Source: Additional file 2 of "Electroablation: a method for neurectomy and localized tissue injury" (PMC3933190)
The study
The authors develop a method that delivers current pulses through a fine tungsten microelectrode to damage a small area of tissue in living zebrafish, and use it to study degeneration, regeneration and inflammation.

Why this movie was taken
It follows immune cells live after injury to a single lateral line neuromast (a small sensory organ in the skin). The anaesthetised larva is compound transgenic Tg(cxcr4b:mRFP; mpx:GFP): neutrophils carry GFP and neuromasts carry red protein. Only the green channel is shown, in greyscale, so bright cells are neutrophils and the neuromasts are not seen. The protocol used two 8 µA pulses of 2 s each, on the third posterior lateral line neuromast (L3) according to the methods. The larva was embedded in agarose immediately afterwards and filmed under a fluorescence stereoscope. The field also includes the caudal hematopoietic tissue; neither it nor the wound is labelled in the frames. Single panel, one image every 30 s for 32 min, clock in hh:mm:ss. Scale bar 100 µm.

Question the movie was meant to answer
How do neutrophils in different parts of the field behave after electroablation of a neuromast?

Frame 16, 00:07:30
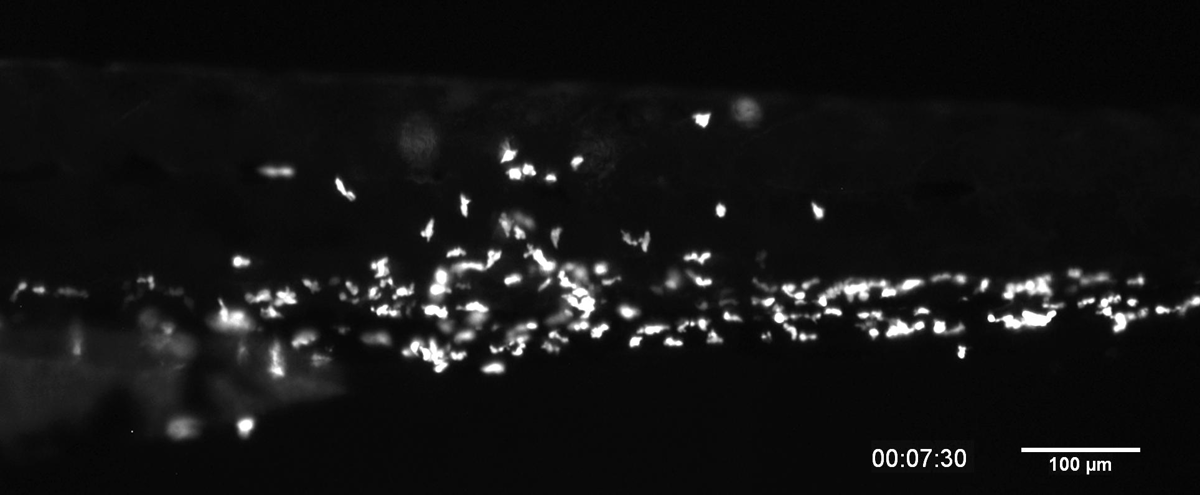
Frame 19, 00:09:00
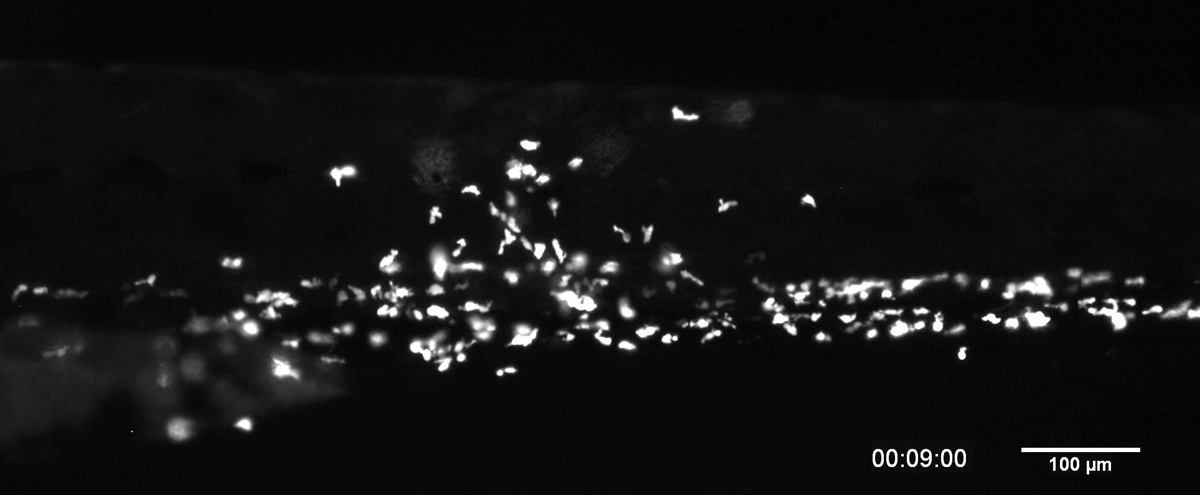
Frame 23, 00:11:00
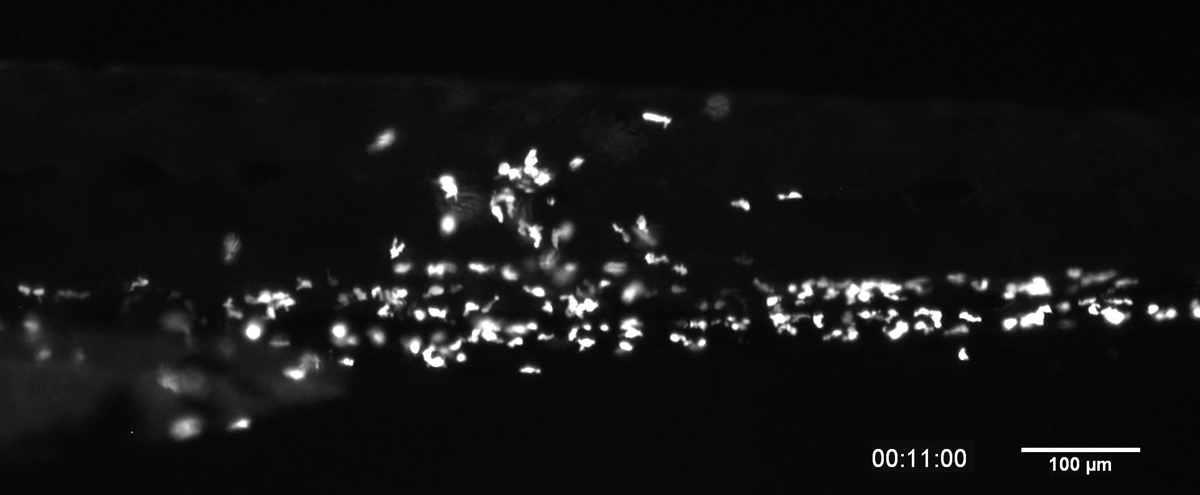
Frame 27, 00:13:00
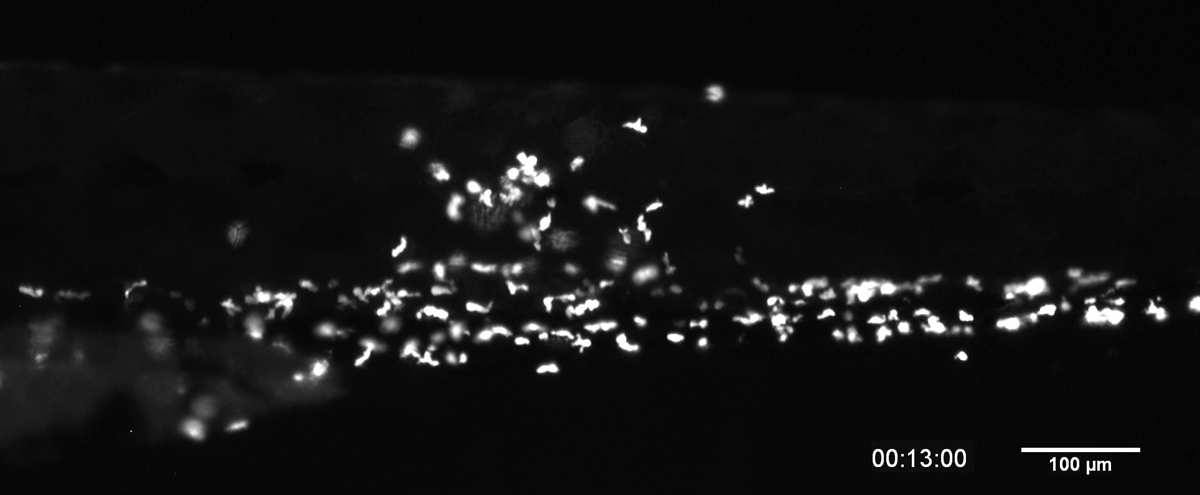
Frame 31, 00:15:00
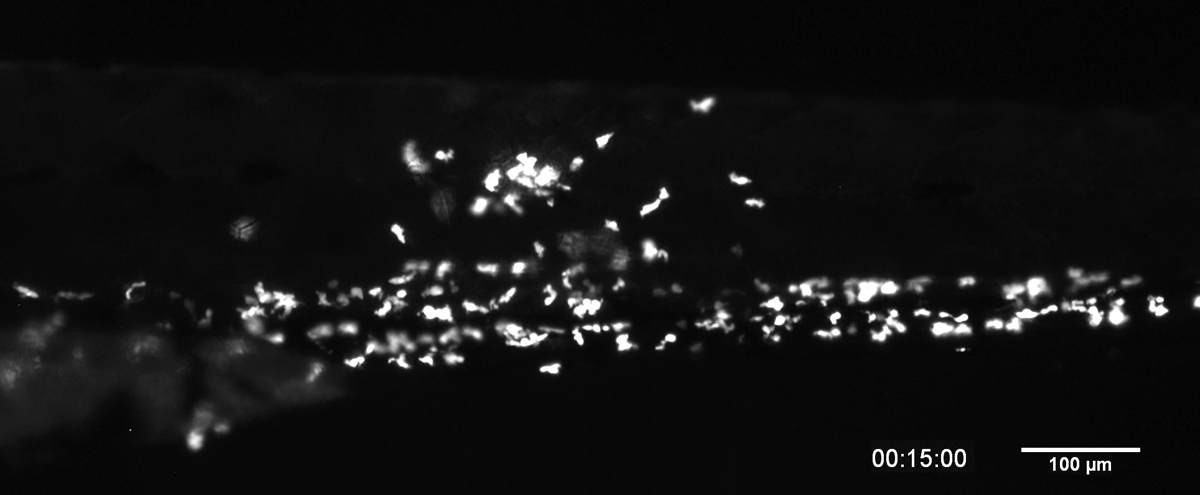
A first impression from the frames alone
Two dorsal neutrophils seem to reuse the same path to the wound about 8 minutes apart. Frames: two neutrophils start near each other close to the dorsal midline, caudal to the wound. One leaves around frames 15-19 and crawls anteroventrally. The other stays nearly in place until about frame 33, then takes almost the same route. By eye, the first cell's positions at frames 23, 27 and 31 nearly match the second's at frames 39, 43 and 47, so both route and pace look repeated. Inference: the second cell may follow a trail, matrix or chemokine, left by the first; both may use one tissue plane or myotome boundary; or a cue front may have reached the second cell late. The long wait before departure does not suit a simple static gradient. Leukocyte trail-laying is known in other systems but is not tested here. The notes treat these cells separately and miss the match.

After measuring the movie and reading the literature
Two wound-seeking immune cells share a rough route
Two immune cells took similar routes to a fish wound about eight minutes apart, but no more alike than separate homing would give, and both came into view at the fish's back from a blurred, different depth before crossing the flank.

The tests that would settle cause, namely labelled tissue planes, depth imaging, leader removal and more larvae, cannot be run on this single-plane movie of one larva. What follows rests on one pair of cells.

After one lateral line organ was burned, neutrophils crawled to it from the blood-forming tissue below and a few from the back. The first reader saw two dorsal cells seem to use one path eight minutes apart, and suggested a trail or a late signal.

The resemblance is real. The two paths lie on average 7.6 um apart, with a best time shift of 16 frames, or 8 minutes, and all three quoted position matches hold. But it is not more than separate homing would give. Simulated cells with the same steps and wobble end up a median 9.5 um apart; the observed pair is at the 31st percentile. A straight line from the second cell's start fits the first path better than the second cell does. Speeds do not match, and for the first third the second cell runs about one cell diameter dorsal to the first. The null borrows these cells' own steps, so it is modest. A second pair lower on the flank also overlaps, about 8-11 minutes apart, which fits common homing but would also fit common following.

The wait is partly real. The second cell hovers in projection for about ten minutes, but as an out-of-focus disc. It then moves to the dorsal edge, shrinking from 21 to 12 um, and descends in sharp focus. The first cell did the same, as did a third. A reference cell stayed equally sharp through frames 10-44, so the microscope did not refocus during the first two. Because the second cell was already near the edge, travel time alone does not explain the delay; a late response is possible and untested.

Coming over the ridge from the opposite flank is one reading, about even odds. Against it as a rule, only 3 of 6 blurred dorsal cells sharpened at or just after the edge; one sharpened in the mid flank and two moved ventrally without being seen to sharpen at the edge, and a further cell blurred and resharpened in the mid flank. The wound itself opens muscle to 22.5 um, so cells can plausibly arrive through depth.

The paper already reports neutrophils from the dorsal ridge and plots no tracks. Published work shows larval leukocytes favouring myosepta and vessels. Trail following is not supported; similar homing from one dorsal region is the ordinary explanation.

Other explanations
1) Trail laid by A and followed by B: about 7%. For: similar route at 8 min lag; the C/E pair also shows a late overlapping path. Against: separation within the null, no matching speed pattern, B one cell diameter dorsal for the first third, B at another focal level while A crossed the flank. Untested: leader removal.
2) Shared tissue plane, myoseptum or vessel: about 20% as a contributor. For: septum-like lines in the background; myosepta and vessels are published routes. Against: by eye both tracks run nearly horizontally at first and cut across the oblique lines. No structure is labelled.
3) Late cue or late response in B: about 20% as a contributor to the delay. For: B was already within 14-21 um of the edge and hovered about 9-10 min before climbing, so travel time alone does not explain the lag. Against: A nearby left earlier; no cue imaged.
4) Identity swap: under 3%; both are visible together in frames 1-33.
5) Drift or refocus: under 5%.

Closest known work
Nearest: PMC3933190 (source, opened) already reports dorsal-ridge neutrophils reaching this wound; left as new is only that 2 of them take similar paths and that 3 come into focus at or just after the dorsal edge.
PMC6581915 (opened in part): larval zebrafish neutrophils and macrophages prefer myosepta as 'highways' and use existing matrix holes, with a 'tunneller and follower' scenario. Same: shared routes. Differs: skin tumour setting, structure labelled.
PMC7604347 (opened in part): leukocytes use vessel surfaces, including the DLAV for macrophages, after tail or heart injury. Differs: wound site, vessels labelled.
PMC8298094 (opened in part): pioneer neutrophils seed swarms at the wound; influence at the target, not along a path.
PMC3413999 (not opened): drift-diffusion analysis of zebrafish neutrophils.
Searches for neutrophil trails and midline crossing gave no direct match in titles and openings.

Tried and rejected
Path reuse beyond chance: not supported (31st and 42nd percentile). Repeated pace: not supported. 'Delay is only travel time': my first reading, withdrawn, because B hovered close to the edge before climbing. 'All blurred dorsal cells round the ridge': withdrawn after a census, 3 of 6. My first figure for the C/E lag (at least 15 min) was wrong; the tracks give about 8-11 min. Following one visible myoseptum: not supported by eye. Drift, refocus, repeated frames: checked. The automatic tracker lost cells at merges; tracks were assembled from its centroids and checked by eye.

